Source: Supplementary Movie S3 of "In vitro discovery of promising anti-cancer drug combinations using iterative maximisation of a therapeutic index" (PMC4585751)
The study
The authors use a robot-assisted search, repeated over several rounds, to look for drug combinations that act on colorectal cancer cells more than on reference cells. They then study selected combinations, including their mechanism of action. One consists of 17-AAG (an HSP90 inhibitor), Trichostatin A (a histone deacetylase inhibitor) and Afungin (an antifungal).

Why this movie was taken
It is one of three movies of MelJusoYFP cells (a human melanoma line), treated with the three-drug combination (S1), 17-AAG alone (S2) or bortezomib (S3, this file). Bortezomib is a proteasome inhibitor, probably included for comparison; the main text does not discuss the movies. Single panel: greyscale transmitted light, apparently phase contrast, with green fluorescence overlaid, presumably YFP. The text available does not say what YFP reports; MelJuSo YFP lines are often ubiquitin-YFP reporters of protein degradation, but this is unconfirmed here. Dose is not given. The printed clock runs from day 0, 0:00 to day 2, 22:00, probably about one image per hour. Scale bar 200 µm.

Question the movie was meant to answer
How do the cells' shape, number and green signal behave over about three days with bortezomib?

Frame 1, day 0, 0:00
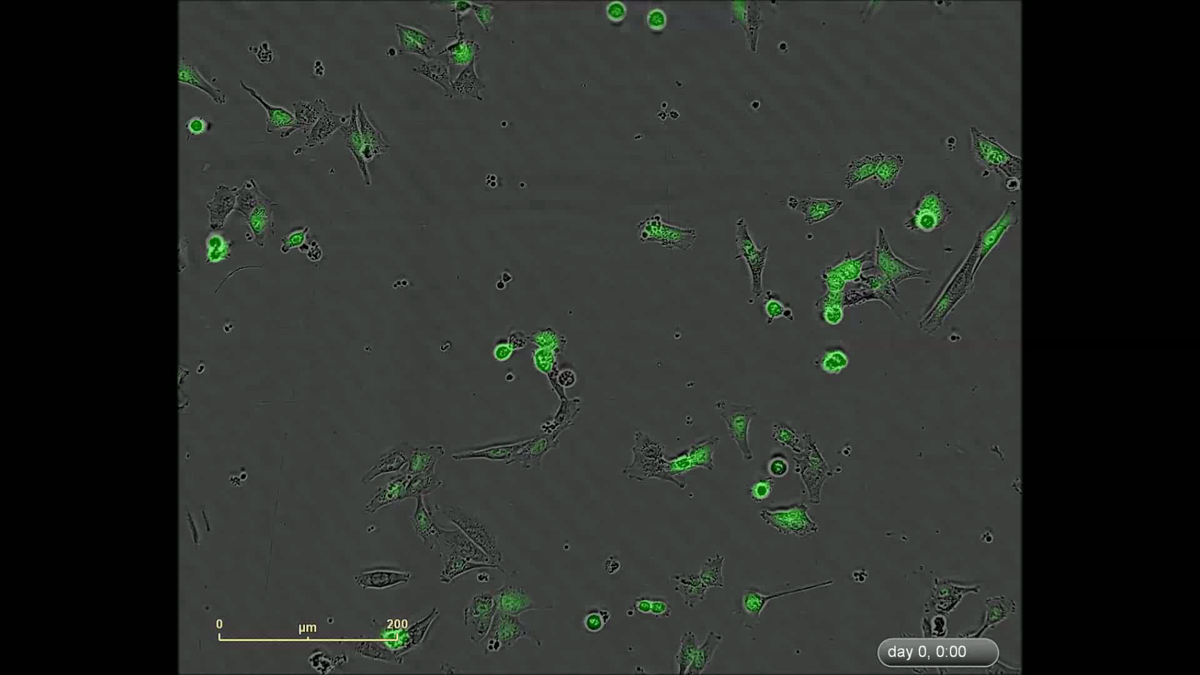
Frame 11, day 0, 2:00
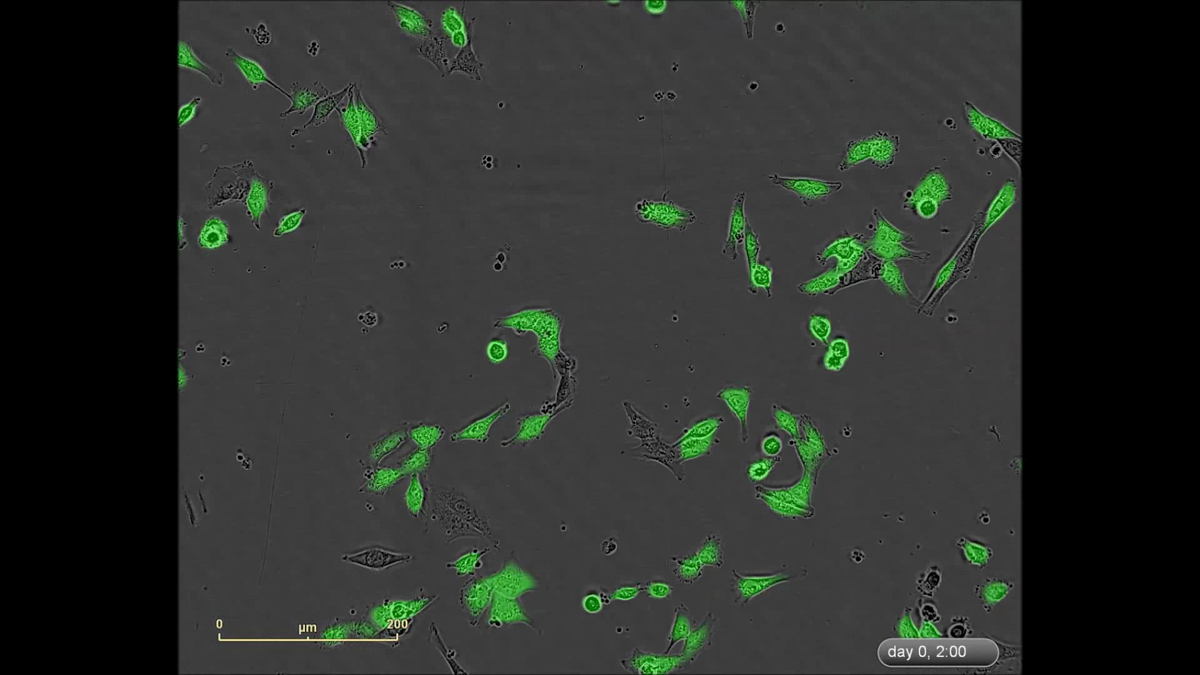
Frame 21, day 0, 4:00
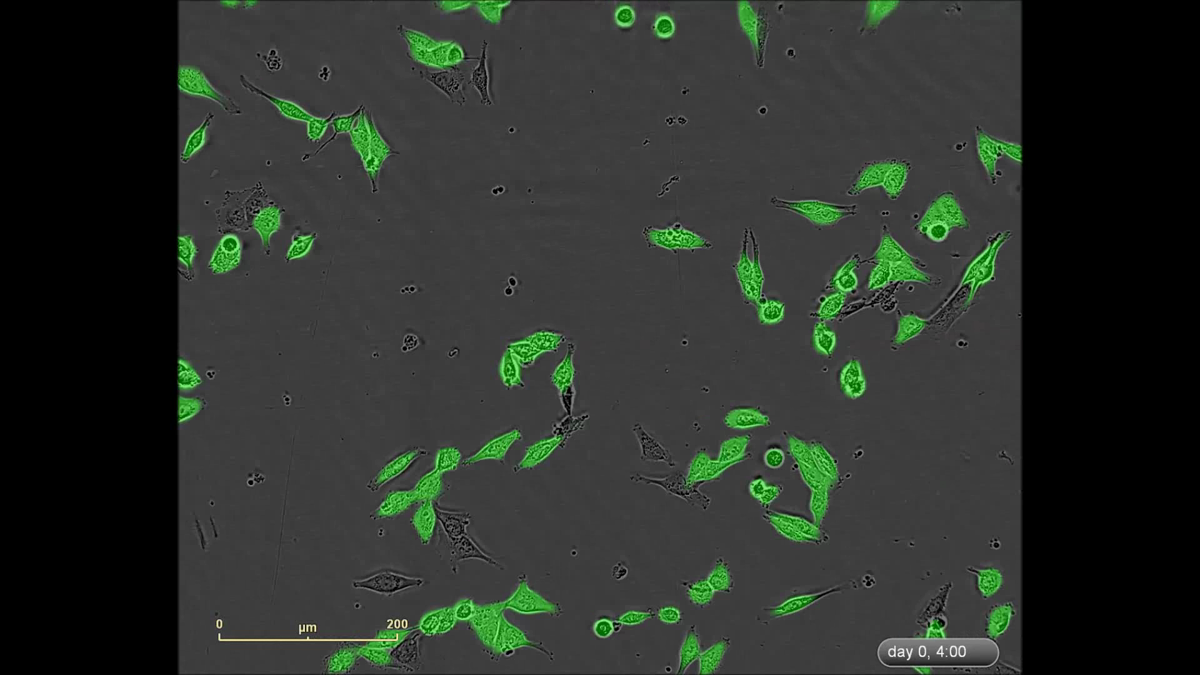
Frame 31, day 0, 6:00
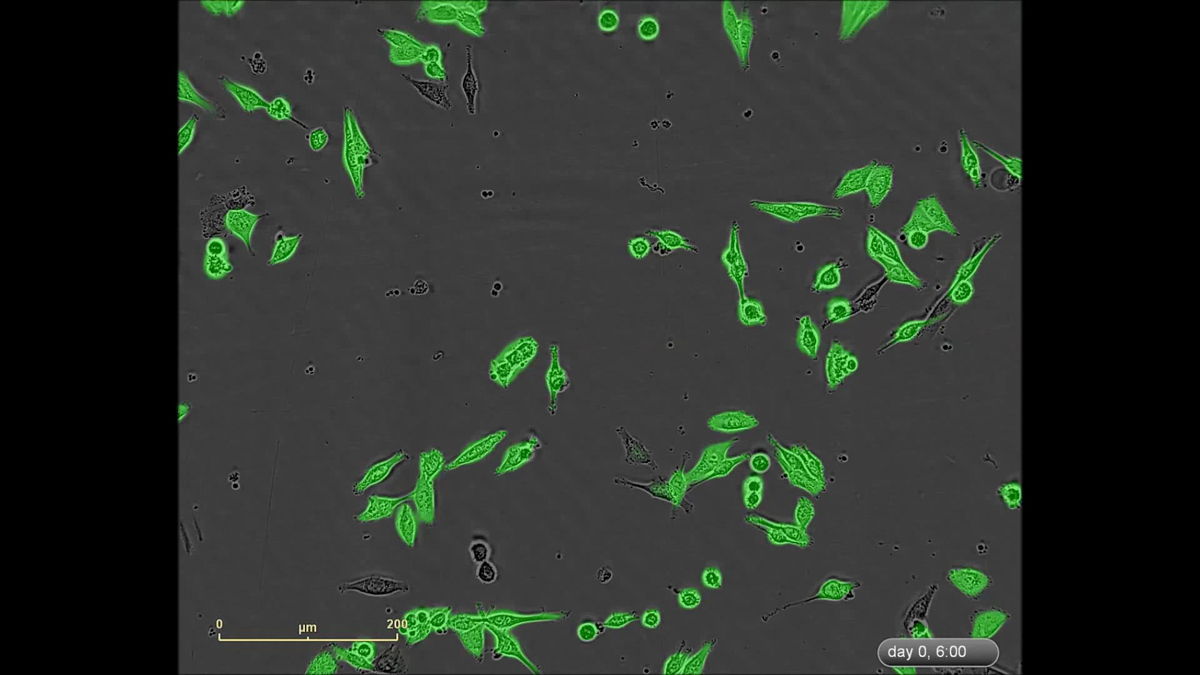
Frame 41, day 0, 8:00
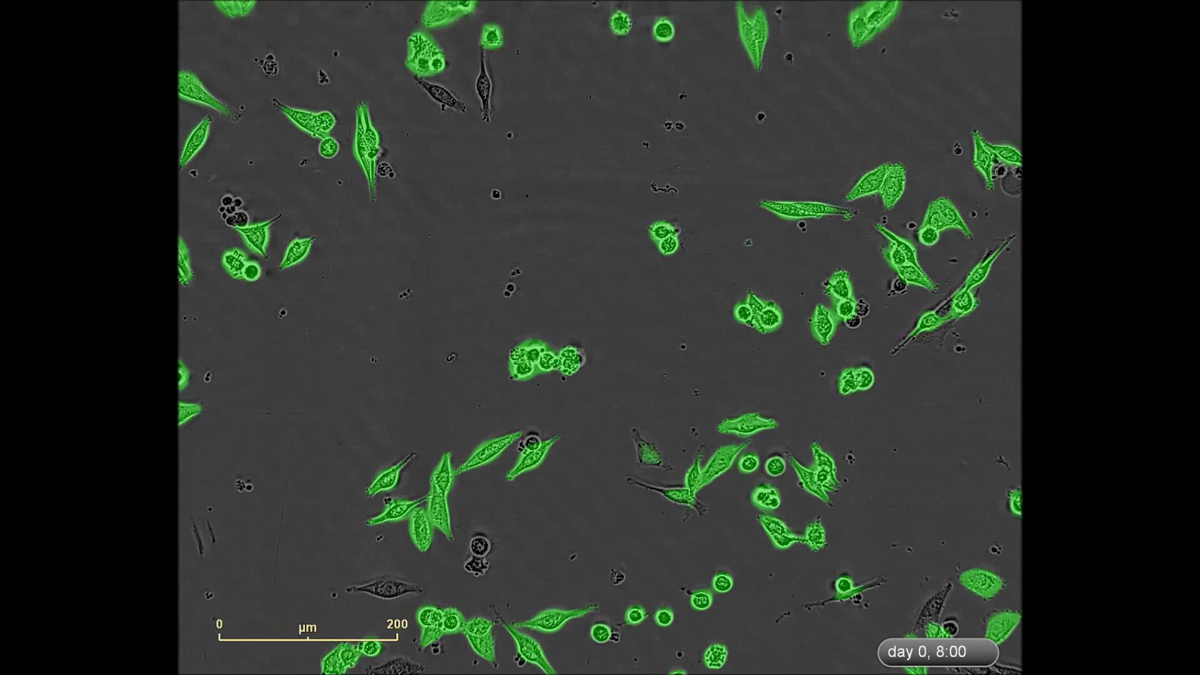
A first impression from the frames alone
Some 'non-expressing' cells are delayed accumulators, and one is also the last to round. Two overlapping flat cells are nearly dark at 2-4 h while their neighbours are strongly labelled, then gain YFP: the lower by about 6-8 h, the upper gradually from 6 to 18 h. The upper cell stays spread until after 18 h. Other dark cells never light up and fragment by about 8 h. Dark cells may therefore be two classes: never-labelled cells that die early, and slow accumulators that retain adhesion. If YFP reports proteasome block, late accumulation with late rounding suggests slower drug action or higher proteasome capacity in that cell. Low expression or slowed translation could also explain it. This qualifies the notes' reading that dark cells make little or no reporter.

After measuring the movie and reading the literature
Late-glowing cells are not generally last to round
Under a drug that blocks the cell's protein-disposal machinery, 2 of 35 tracked glowing melanoma cells clearly began to glow hours late, but only one of them stayed spread unusually long, so one striking cell does not show that late glowing goes with resistance.

The tests that would settle this could not be run: no raw intensities, second fluorophore, proteasome probe or second bortezomib field. The one test that could, onset against rounding across cells, did not support the finding's interpretation.

The movie is a positive control. Melanoma cells with a fluorescent reporter receive bortezomib, a proteasome blocker, and turn green; the supplement says no more. A comparable published line carries a ubiquitin-YFP fusion, invisible until the proteasome is blocked; that this is the same construct is inference.

The late greening is real. The upper dark cell reads zero through 4 h, begins at 6 h and levels near 14 h. Between 8 and 14 h its total signal rises from 20,000 to 70,000 units at roughly constant area, so it is not merely contracting. The lower cell goes from 0.3 at 4 h to 100 at 8 h. These are the only 2 of 35 scored lit cells with onset at 6 h or later; a third was lit by 4 h.

The proposed link to lasting adhesion does not hold in these cells. The lower one rounded by 12 h, the median for lit cells, and the 4 h one at 6 h. Two cells at the lower right edge, bright by 2 h, stayed spread to 18 h as the upper one did. Across 35 hand-scored cells, onset class and rounding give rho -0.17 (interval -0.53 to 0.23), the opposite sign to the proposal. Leaving out the upper cell, cells brighter at 2 h rounded somewhat later (rho 0.37, uncorrected p 0.033). That single result, among about a dozen, counts against complete independence and also against the first reader. In partial favour of the reader, the two lower-right cells were dim at 0 h.

Nor are never-green cells a clean early-dying class: 6 of 11 rounded by 8 h, the rest at 10-16 h (median 8 against 12 h, p 0.17).

The ordinary account, variable reporter production seen through a display that clips at zero and near 110, I put at about 65%. It is inferred. A genuine delay unrelated to adhesion remains possible at about 15%.

Neither sister movie contains bortezomib. All four figures were opened and none shows these cells. Nine searches found no paper pairing reporter onset with rounding per cell. What remains is a caution: a cell dark at 2-4 h may still carry the reporter, and one late cell is not evidence of resistance.

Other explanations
(a) Slower drug action or higher proteasome capacity delays both YFP and rounding (about 8%). FOR: upper cell; P and Q were also among the dimmer cells at 0 h (16, 20) and rounded at 20 h. AGAINST: lower cell 12 h, d 6 h; other dim-at-0 h cells c, N1, N2 rounded at 6 h; P and Q reached 105-106 by 2 h; the onset trend has the opposite sign. 
(b) True delay in build-up (translation, cell state, or proteasome capacity) without a link to adhesion (about 15%). FOR: upper cell at 0 for 4 h, then an 8 h rise. AGAINST: nothing decisive; cannot be separated from low production. 
(c) Brighter early signal goes with later rounding, the reverse of the finding (about 7%). FOR: rho 0.37 after dropping one cell. AGAINST: 0.26, p=0.13 with all 35; post hoc; thickness and display clipping confound it. 
(d) Artefact: overlap, contraction, scaling (about 5%). FOR: lower cell touches bright cells; area falls between 6 and 8 h. AGAINST: upper cell is isolated from 4 h and rises 20k to 70k at near-constant area. 
Separate question, never-lit cells as an early-dying class: 6 of 11 rounded by 8 h, 5 of 11 later, p=0.17; not shown, not excluded.

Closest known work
Nearest: PMC3507821 (opened at passages): MelJuSo cells stably expressing Ub-G76V-YFP, undetectable untreated and strongly raised by the proteasome inhibitor MG132. Same: cell line, YFP rising on proteasome block. Differs: fixed-time blots and images in the passages read; no onset or rounding per cell. That S3 uses the same construct is inferred, not stated. 
PMC4568923 (opened at passages): unstable DIAP1-YFP in HEK293 rises with MG132 or thiostrepton; readouts at population level in what I read. 
PMC4461398 (not opened, abstract opening only): cell-to-cell variability in TRAIL killing; other drug and readout. 
Left as new: only a description, in one field, that 2 of 35 lit cells came on at 6 h or later and rounded at 12 and 20 h. Nine searches found no paper pairing per-cell reporter onset with rounding under bortezomib.

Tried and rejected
First whole-frame segmentation merged the field; its upper-cell areas and dark/bright counts were discarded and redone in a local crop. My first draft counted four late-onset cells; measuring at 2 h cut this to two, plus one lit by 4 h. It also called onset and rounding 'uncoupled'; the intervals do not support so strong a word. Disc radius 5, 7 and 9 px gave similar rho (0.13-0.18 at 0 h, 0.21-0.26 at 2 h). Seven cells have ambiguous identity or averaged rounding times; dropping them changed little. Lower-cell readings at 18-22 h may be neighbours and are not used. Repeated frames: the window holds about 12 images, not 124. Stage jumps checked; haze starts after about 24 h.

